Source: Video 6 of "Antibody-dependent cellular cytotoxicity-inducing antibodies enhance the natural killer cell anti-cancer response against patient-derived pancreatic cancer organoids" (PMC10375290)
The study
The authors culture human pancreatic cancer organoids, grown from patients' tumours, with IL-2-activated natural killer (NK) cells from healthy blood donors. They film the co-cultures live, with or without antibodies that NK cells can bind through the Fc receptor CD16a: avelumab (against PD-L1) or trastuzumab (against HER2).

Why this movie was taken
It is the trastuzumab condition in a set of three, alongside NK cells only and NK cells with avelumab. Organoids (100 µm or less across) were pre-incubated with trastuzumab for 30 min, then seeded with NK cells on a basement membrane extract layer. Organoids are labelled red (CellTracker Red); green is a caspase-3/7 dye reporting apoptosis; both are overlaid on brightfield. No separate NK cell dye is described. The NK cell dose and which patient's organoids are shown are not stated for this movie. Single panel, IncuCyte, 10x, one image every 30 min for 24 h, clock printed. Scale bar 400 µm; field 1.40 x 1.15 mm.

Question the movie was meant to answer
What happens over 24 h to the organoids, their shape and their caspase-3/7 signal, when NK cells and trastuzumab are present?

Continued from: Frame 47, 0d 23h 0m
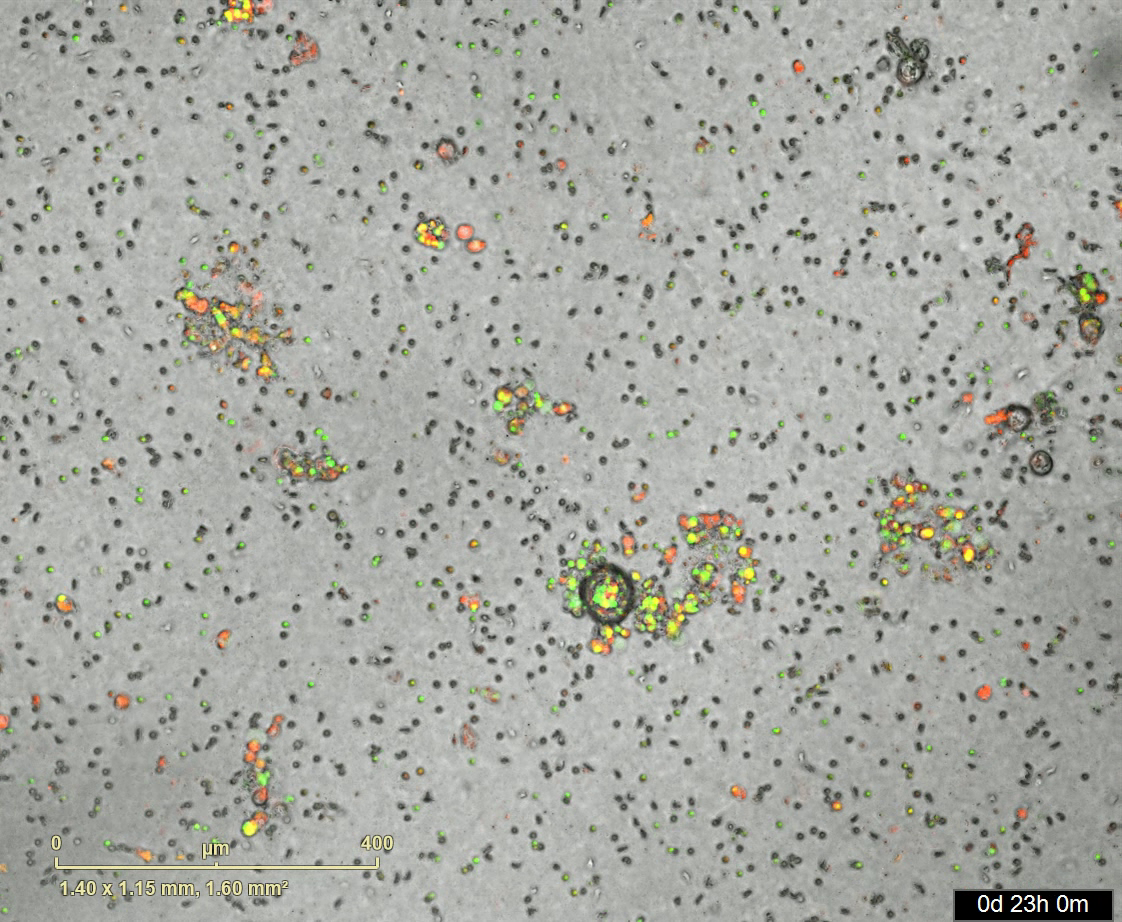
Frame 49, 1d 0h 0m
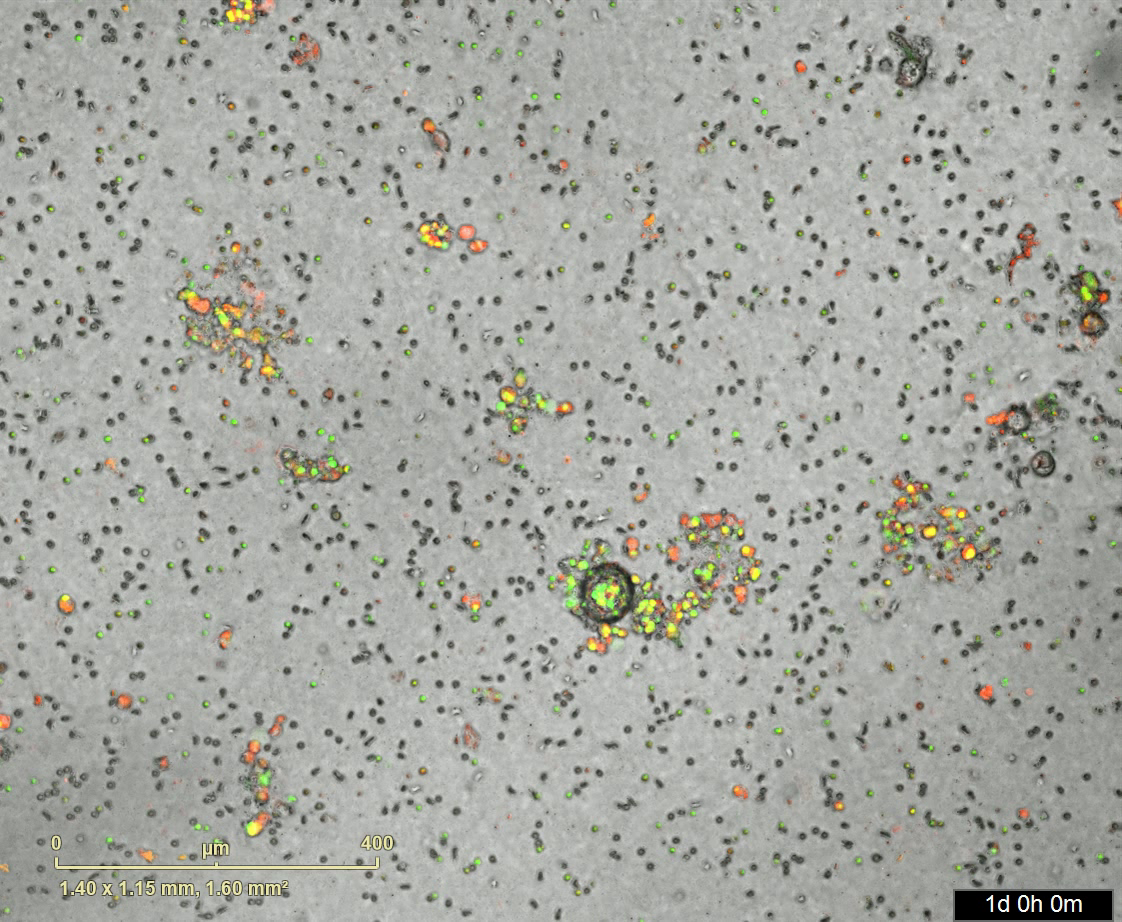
Killing has largely run its course by 24 h, though a few tumour cells may still be alive. The labelled cell in the upper field, rounded at 23h, splits its label into a bright end and a paler body at 23h 30m and is drawn out with a bright bulb at 24h. Such active reshaping suggests it was alive until now. The bulb could be renewed spreading, a daughter cell or a dying bleb, and a weak caspase-3/7 rise in it cannot be excluded. The elongated body near the right edge stays negative, and the NK-sized cells beside its tail thin out by 24h. Its shape has hardly changed in 24 h, so its survival is unproven.

The left mid-field organoid remains one strip with caspase-positive cells along it, so loss of its cyst shape has not led to dispersal. The small round cyst next to the organoid at the debris is still closed and negative. The largest cyst keeps its rim around dying contents, and the older apoptotic heaps hardly change.

Over 24 h, most sizeable organoids lost their epithelial architecture and gained caspase signal, but unevenly. This fits contact-dependent NK killing; this movie alone cannot separate trastuzumab's CD16a-mediated contribution from natural cytotoxicity.

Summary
Trastuzumab should link HER2 on tumour cells to CD16a on NK cells, prompting perforin and granzyme release at contacts; IL-2-activated NK cells can also kill without antibody. For the first hour, the larger organoids kept their epithelium without a clear caspase-3/7 rise. Apoptosis became visible in some organoids between 1h 30m and 3h, and the knobbly one was coming apart by 5h. One small cyst shrank abruptly at 2h 30m, then resealed around a smaller lumen. The largest cyst gained luminal caspase signal from 5h 30m and contracted from about 85 to 70 µm, but kept a closed rim to 24h. The touching pair was a loose, mostly positive heap by 8h 30m; its last compact core turned positive only at about 16h. The lower left organoid dispersed by 11h, and the upper left remnant broke up from about 12h. The two mid-field cysts, one of them the resealed cyst, collapsed between 15h and 17h and gained more caspase signal by 23h. A small weakly labelled cyst and a few labelled cells stayed caspase-negative. Asynchronous loss suggests that local contacts and tumour susceptibility, rather than one shared death time, set the pace.

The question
With NK cells and trastuzumab present, most sizeable organoids lost their smooth or lumen-bearing architecture and became caspase-3/7-positive clusters, scattered cells and debris; the caspase-positive area of the field rose about 13-fold. The frames at 0h, 5h, 11h, 17h and 24h show this progression. The movie answers the descriptive question clearly for most sizeable organoids, but not for all tumour material: the upper-right dark organoid deformed without clear caspase signal, and a small cyst stayed closed. In the paper's organoids-alone movie, caspase signal rises only about 4-fold and most large organoids stay intact, so spontaneous decline alone is an unlikely explanation. In the NK-only movie, caspase-positive area rises about 12-fold, yet several rounded, closed organoids remain at 24h. These are single fields with different organoids, so trastuzumab may add architectural collapse, but its effect is not proven here. Matched fields and an antibody-without-NK control are needed.

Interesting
1. Both mid-field cysts collapsed hours before most of their cells became caspase-positive, although caspase-3 follows granzyme B within minutes in HeLa cells attacked by an NK cell line (PMC6092488). Loss of junctions or wall tension may come first, with death following. I am fairly sure of the order, less of the cause. Filming E-cadherin and a membrane-permeability dye alongside caspase, with and without caspase or perforin inhibition, would test it.

2. One small cyst fell from about 41 to 32 µm within half an hour, left a caspase-positive clump beside it, and re-formed a lumen by 4h; it failed only after 15h. Epithelium may reseal after losing a few cells, which would delay NK killing. I am fairly sure of the shrinkage and new lumen, less of the resealing. Confocal imaging with a junction label and a lumen-leak dye would test it.

3. The largest cyst filled with caspase-positive cells while its wall lost tracker and a dark rim persisted. Dying epithelium may be shed inward and held by residual wall or matrix; NK entry is possible. I am fairly sure of the pattern, unsure of the source. Separate NK, epithelial and laminin labels would tell.

4. NK-sized cells clumped beside an elongated labelled body for much of the time from 13h 30m to 23h 30m without caspase signal appearing in it. It could be a HER2-low or stromal cell, or already dead, since it hardly changed shape. A second labelled cell, also touched by NK-sized cells, kept changing shape to 24h and was probably alive. Staining for HER2, EpCAM and fibroblast markers with a viability dye would separate these.

